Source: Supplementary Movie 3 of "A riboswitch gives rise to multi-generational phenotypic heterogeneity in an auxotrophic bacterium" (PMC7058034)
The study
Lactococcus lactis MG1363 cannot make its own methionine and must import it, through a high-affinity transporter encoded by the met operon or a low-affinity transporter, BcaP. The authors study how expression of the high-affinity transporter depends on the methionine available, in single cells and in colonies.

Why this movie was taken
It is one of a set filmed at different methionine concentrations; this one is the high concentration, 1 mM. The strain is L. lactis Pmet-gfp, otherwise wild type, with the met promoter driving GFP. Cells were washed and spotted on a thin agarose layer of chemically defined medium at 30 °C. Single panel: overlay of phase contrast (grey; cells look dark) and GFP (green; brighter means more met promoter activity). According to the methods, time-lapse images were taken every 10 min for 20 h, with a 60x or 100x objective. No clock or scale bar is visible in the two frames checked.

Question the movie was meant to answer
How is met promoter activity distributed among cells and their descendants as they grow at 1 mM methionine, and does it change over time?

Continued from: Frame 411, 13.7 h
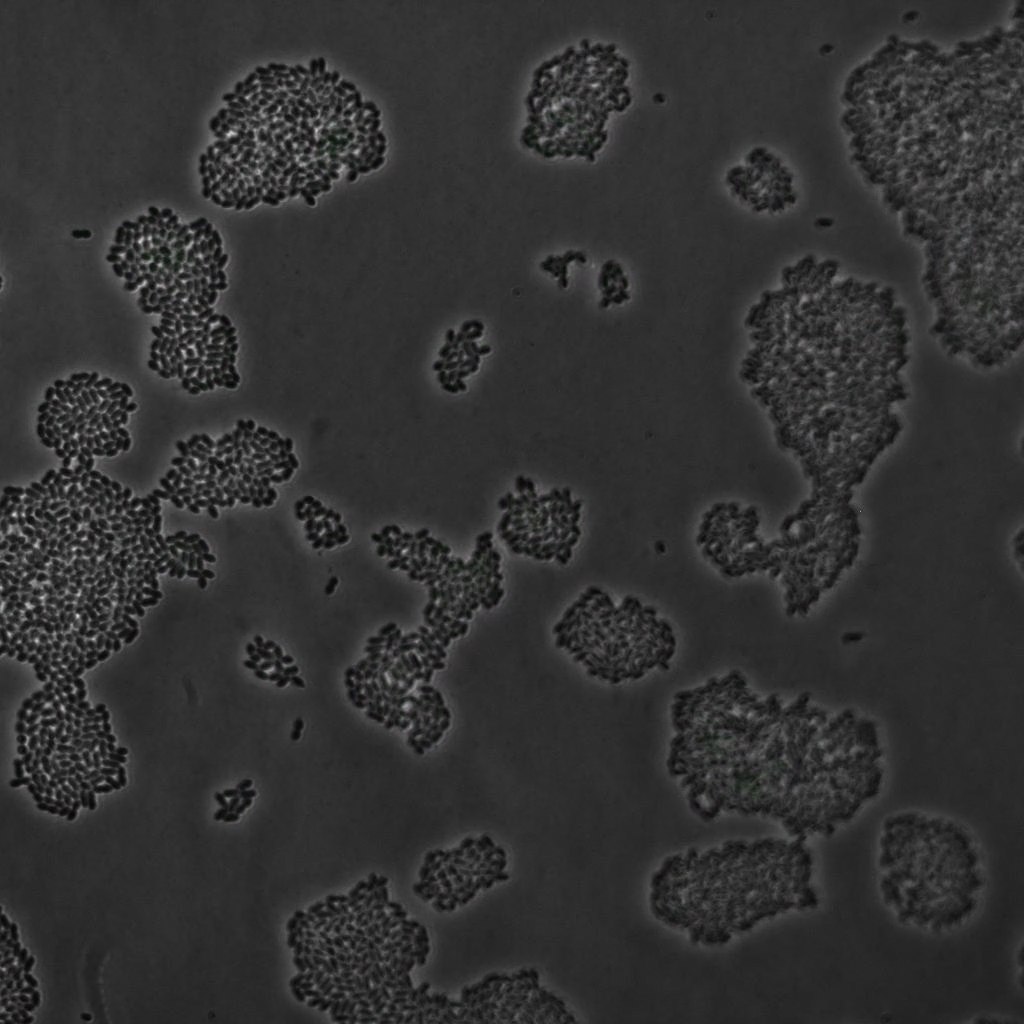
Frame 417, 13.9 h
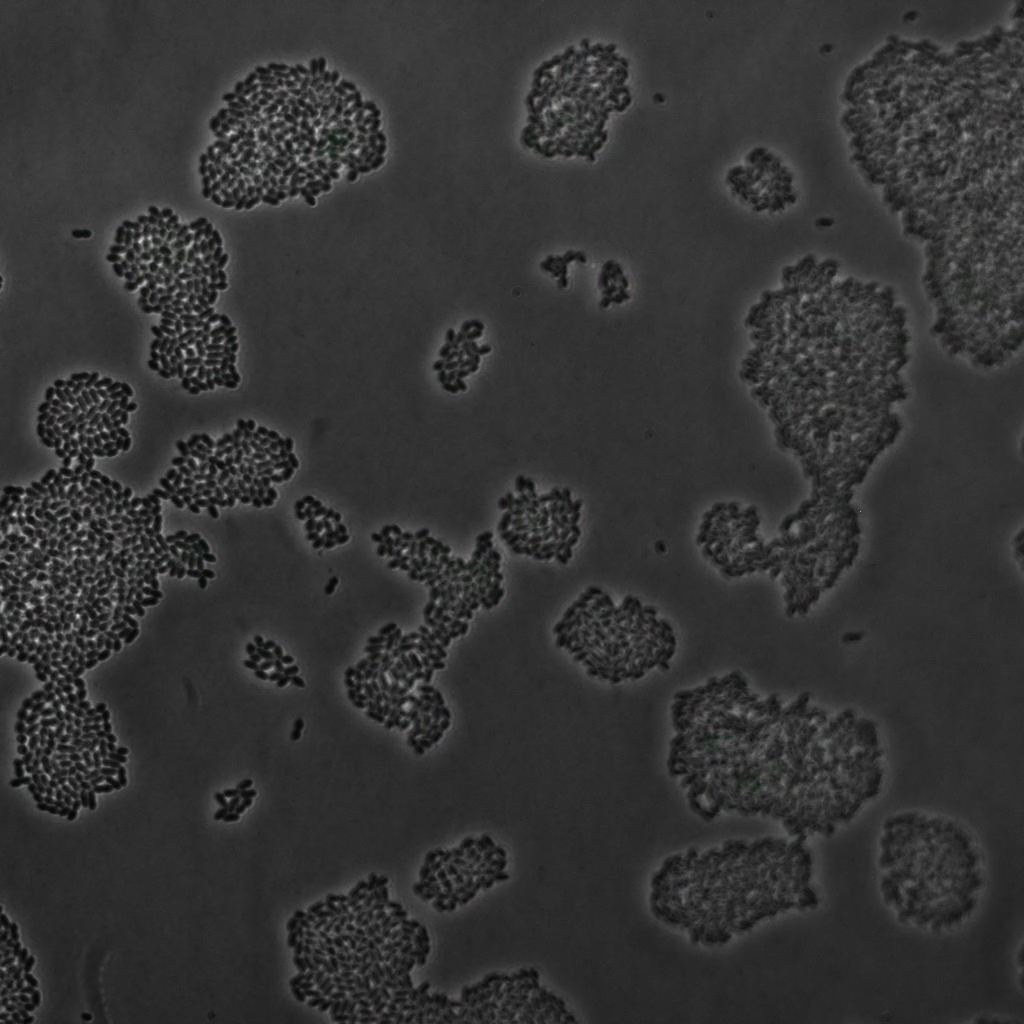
The population stays in stationary phase, with no visible change in about ten minutes. Every colony keeps its outline and cell arrangement, the small clusters gain no cells, and the isolated cells and pairs that never built colonies remain undivided. During exponential growth, even this short step would have added roughly a tenth to each colony, so the arrest is close to complete. Cells remain intact and phase-dark. The slight overall brightening also affects the empty agarose, so it is illumination rather than a change in the cells.

GFP persists only as faint traces, mainly inside the formerly positive patches, and no lineage recovers signal. The rapid loss of fluorescence is therefore over, but this does not separate acid quenching from proteolysis or bleaching. Nor does it show whether the met promoter is off: starved, acidified cells probably make little new protein, so a lineage could keep its promoter state without displaying it.

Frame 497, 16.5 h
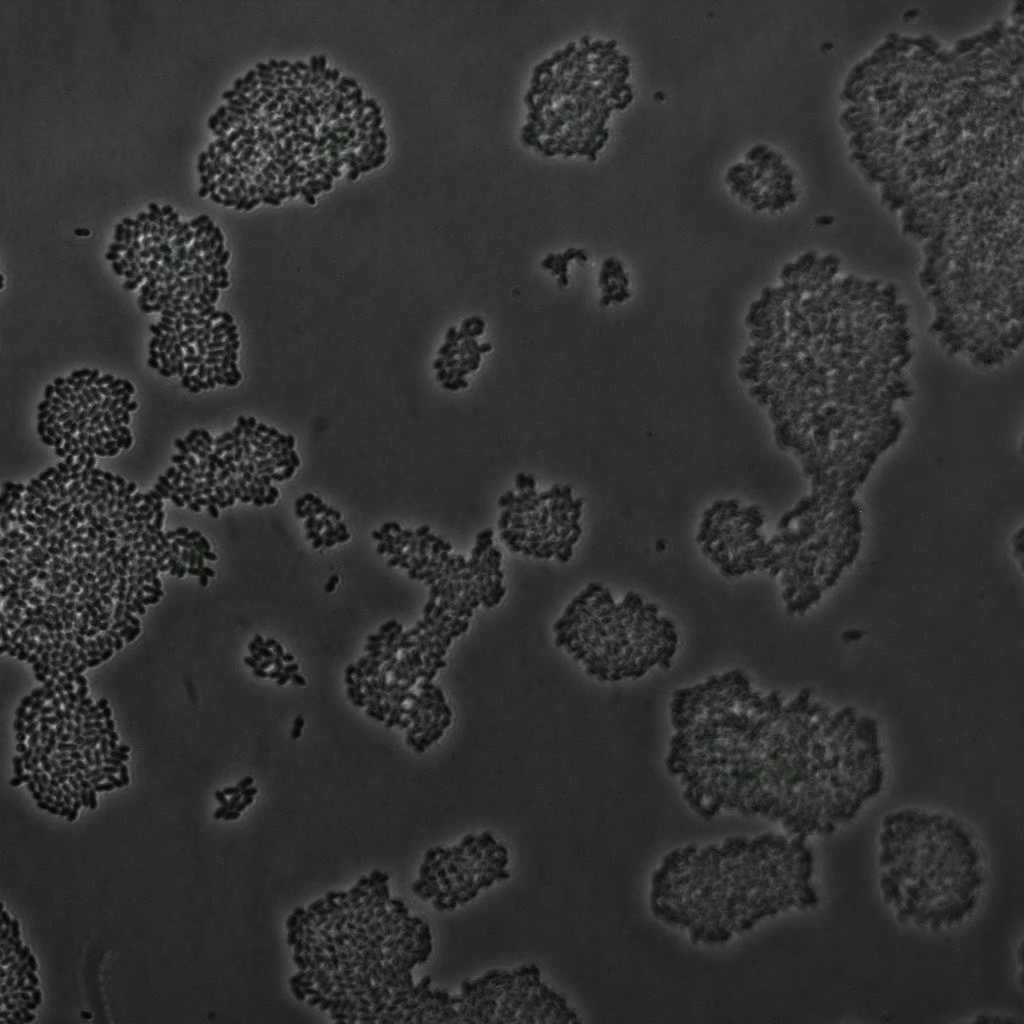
The population remains arrested: for another 2.6 h, nearly two doublings' worth at the fastest earlier rate, colonies keep their outlines and even their individual cell arrangements. The small clusters gain no cells, and isolated cells and pairs still do not divide. Cells stay phase-dark, so they are not lysing widely; lactococci often survive energy starvation for some time, but viability cannot be judged here.

The faint GFP comes back slightly in the interiors of the formerly positive patches, to roughly a tenth of its 11 h level by about 15 h, and then eases down again by 16.5 h. Dark colonies stay dark throughout, so the traces still follow lineage. Without growth this is weak evidence for renewed met promoter activity; a small recovery of cytoplasmic pH unmasking surviving GFP, or a slight change in focus or exposure, is at least as likely. The signal is close to the limit of what can be seen, and the undivided pair and smallest clusters do not regain any. If the recovery is real, part of the earlier loss was masked rather than destroyed protein. The old lineage pattern survives as inherited protein, without revealing current promoter state.

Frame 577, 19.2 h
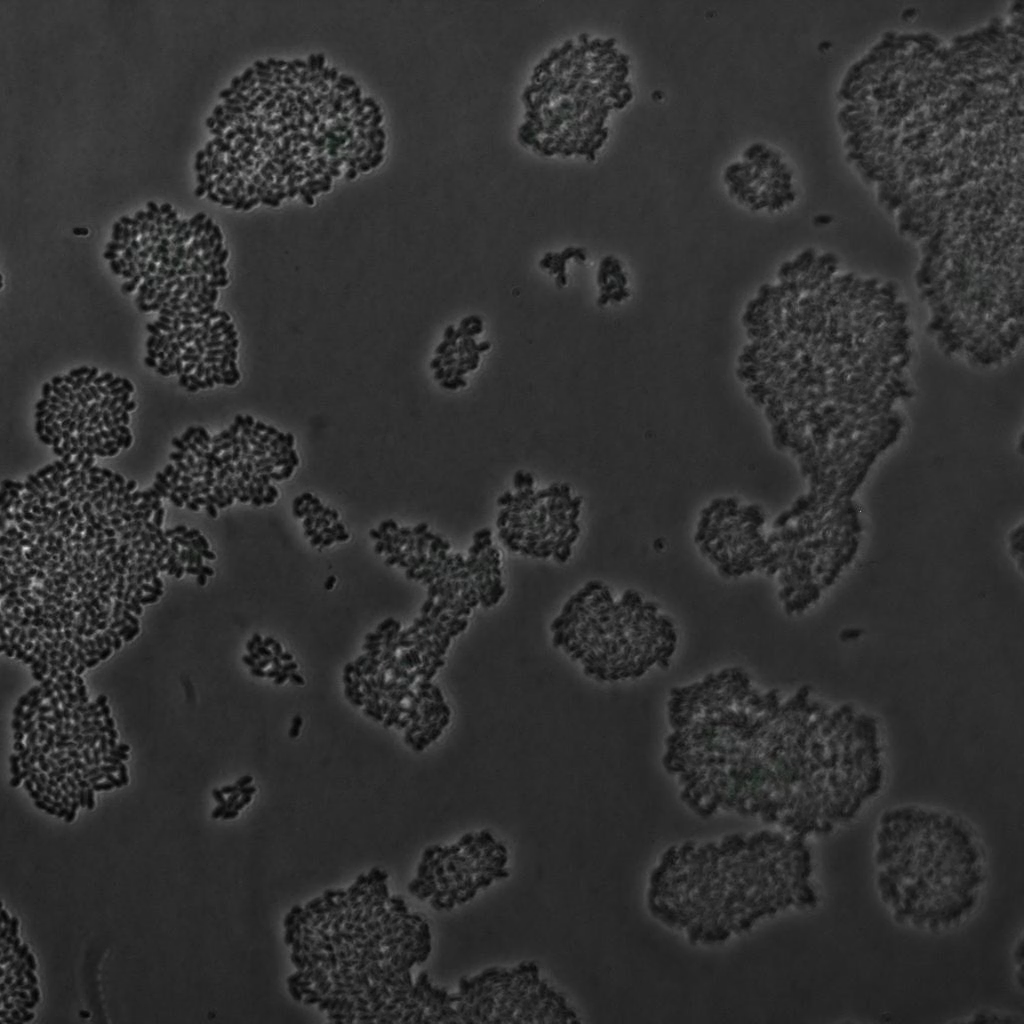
The population stays in stationary phase and no growth is visible in another 2.7 h. Colonies keep the same cell-by-cell packing, the small clusters gain no members, and the isolated cells and pairs are still undivided after 19 h. Cells remain phase-dark, so about seven hours of arrest has not caused widespread lysis. Autolysins such as AcmA are evidently not breaking the cells open, though viability remains unknown.

The faint GFP declines slowly, by roughly 40% over the interval, in the interiors of the same formerly positive patches, and no new lineage lights up. Without growth this is not dilution; slow bleaching or proteolysis that is no longer balanced by new synthesis would explain it. Arrested colonies at 0.025 mM methionine lose a comparable fraction over their last four hours while still bright, so slow decay seems usual for non-growing cells here, unlike the abrupt loss as growth stopped. This remnant is best read as a record of met promoter activity during growth. What the movie supports is therefore the earlier result: at 1 mM methionine, on and off lineages grew side by side, and their states were largely inherited until growth stopped.

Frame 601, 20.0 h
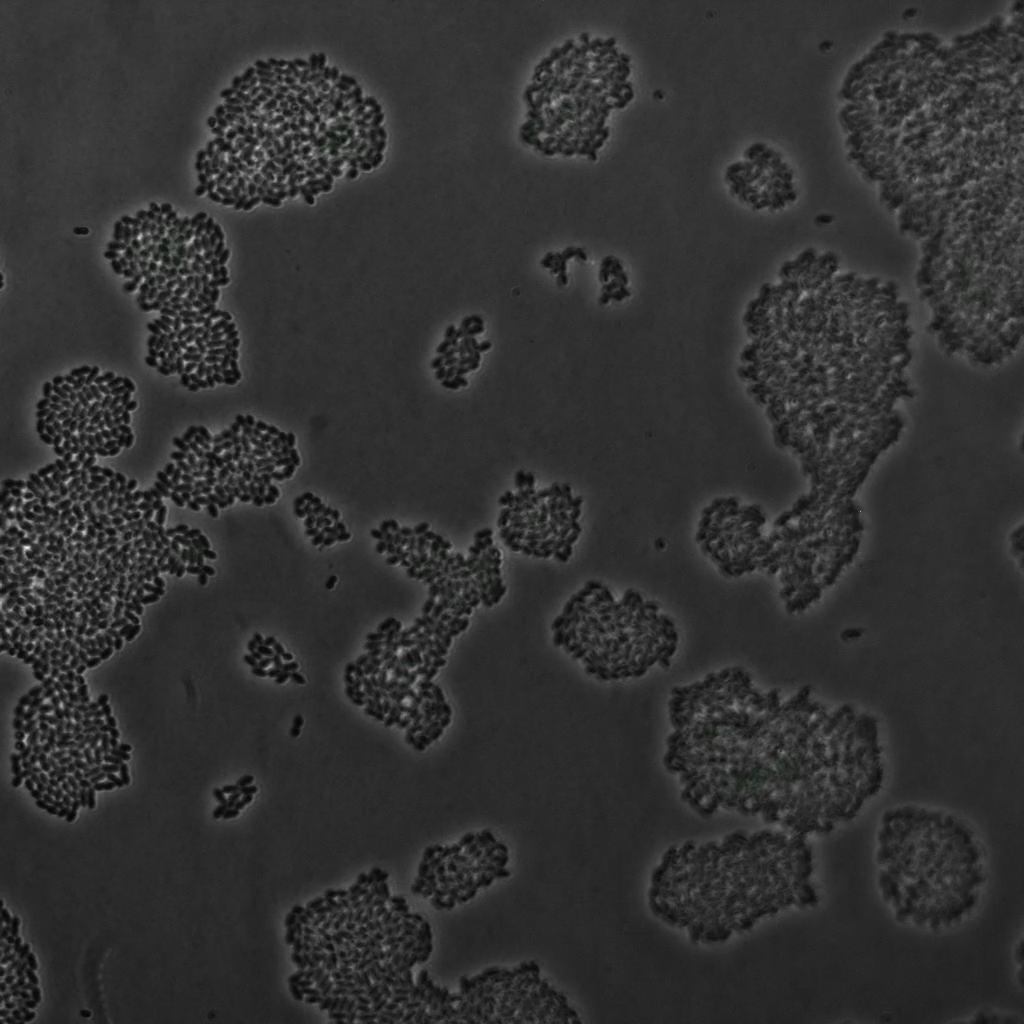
The population ends the movie still in stationary phase, with no visible growth, lysis or rearrangement over the last 0.8 h. Colonies keep the same cell packing and cells stay phase-dark. Faint GFP remains in the same formerly positive patches, including the small cluster touching the large dark colony, so the remnant still marks lineage history rather than current met promoter activity.

The isolated cells and pairs remain undivided, but only about the first 12 h tested them, because after that the whole population was arrested. They may have been damaged by washing, dormant or simply very late; this movie cannot say which. The differences in final colony size therefore probably reflect mainly when each founder left lag before the shared limit arrived, not a cost or benefit of met expression. Whether on and off lineages would resume their former states in fresh medium remains untested here.

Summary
*Lactococcus lactis* must import methionine. At 1 mM, lineages without visible met promoter activity grew well, so expression below the visible level, together with BcaP, evidently supplied enough. The founders were already mixed at 0 h: most were dark, a minority GFP-positive. They stayed in lag for about 2.5 h and left it cell by cell. Dark lineages were often first by 5.2 h, while several bright cells divided late and diluted their inherited GFP. By 7.9 h chains of attached daughters were folding into single-layer colonies. From about 8 h to 11 h lineages founded by GFP-positive cells brightened while multiplying, so they were making new GFP; colonies from dark founders stayed dark with little exception. Growth began to slow at about 11 h, and from 11.3 h, steeply from 11.7 h, GFP fell in all positive lineages. The cells were in stationary phase by 13.7 h and stayed phase-dark and static to 20.0 h, with only faint GFP traces that recovered slightly near 15 h and then slowly declined.

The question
The movie answers this partly. At 1 mM methionine, met promoter activity during growth is neither uniformly on nor uniformly off: a subset of lineages expresses it beside dark ones. The founder's state predicts its descendants' state, even after GFP has been diluted to near invisibility around 7.9 h. The 0.0 h frame shows the mixed founders, and 10.0–11.0 h shows expression during growth, including a sharp border between positive and dark cells that came from separate founder clusters. Activity does change: positive lineages resume strong synthesis after about 8 h, and one small group may switch on at about 10.2 h. The visible heterogeneity then nearly disappears between 11.3 and 13.7 h. Falling expression at high methionine may be part of this, but because undivided cells darken too, GFP no longer reports the promoter reliably and the late darkness does not by itself show shut-off. In the companion movie at 0.025 mM, positive lineages become brighter as growth ends, so the late loss is not an inevitable result of arrest; display settings may differ between movies. Switching rates need tracking of many lineages.

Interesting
1. GFP fell together in large patches, small clusters and an undivided pair as growth stopped (11.3–13.7 h). The timing is clear; the cause is not. Acid quenching and proteolysis are candidates, but at 0.025 mM colonies with similar cell cover stayed bright, and with 1 mM methionine plus homocysteine GFP fell by more than half as growth ended yet remained visible. Loss may be exposed only where new GFP synthesis is low. Stronger buffering, a pH-insensitive reporter and a cytoplasmic pH sensor would separate these.

2. Lag varied from a few hours to more than 12 h, and GFP-positive founders often started later. Cells that entered more starved might both express met genes and recover slowly. I am moderately sure of the trend but not of a causal link, since some dark cells also stayed undivided. Tracking many founders after different precultures, with a viability stain and a constitutive control reporter, would test it.

3. Expression memory outlasted visible GFP. A positive edge group in one mostly dark colony descends from a GFP-positive founder cell, so it is inheritance, not a new switch. The one candidate switch is a small group in a large out-of-focus colony that lights up from about 10.2 h with no earlier GFP; my confidence is low because of the blur. Microfluidic lineage tracking at constant methionine and pH could measure switching, and a T-box mutant could test the regulator.

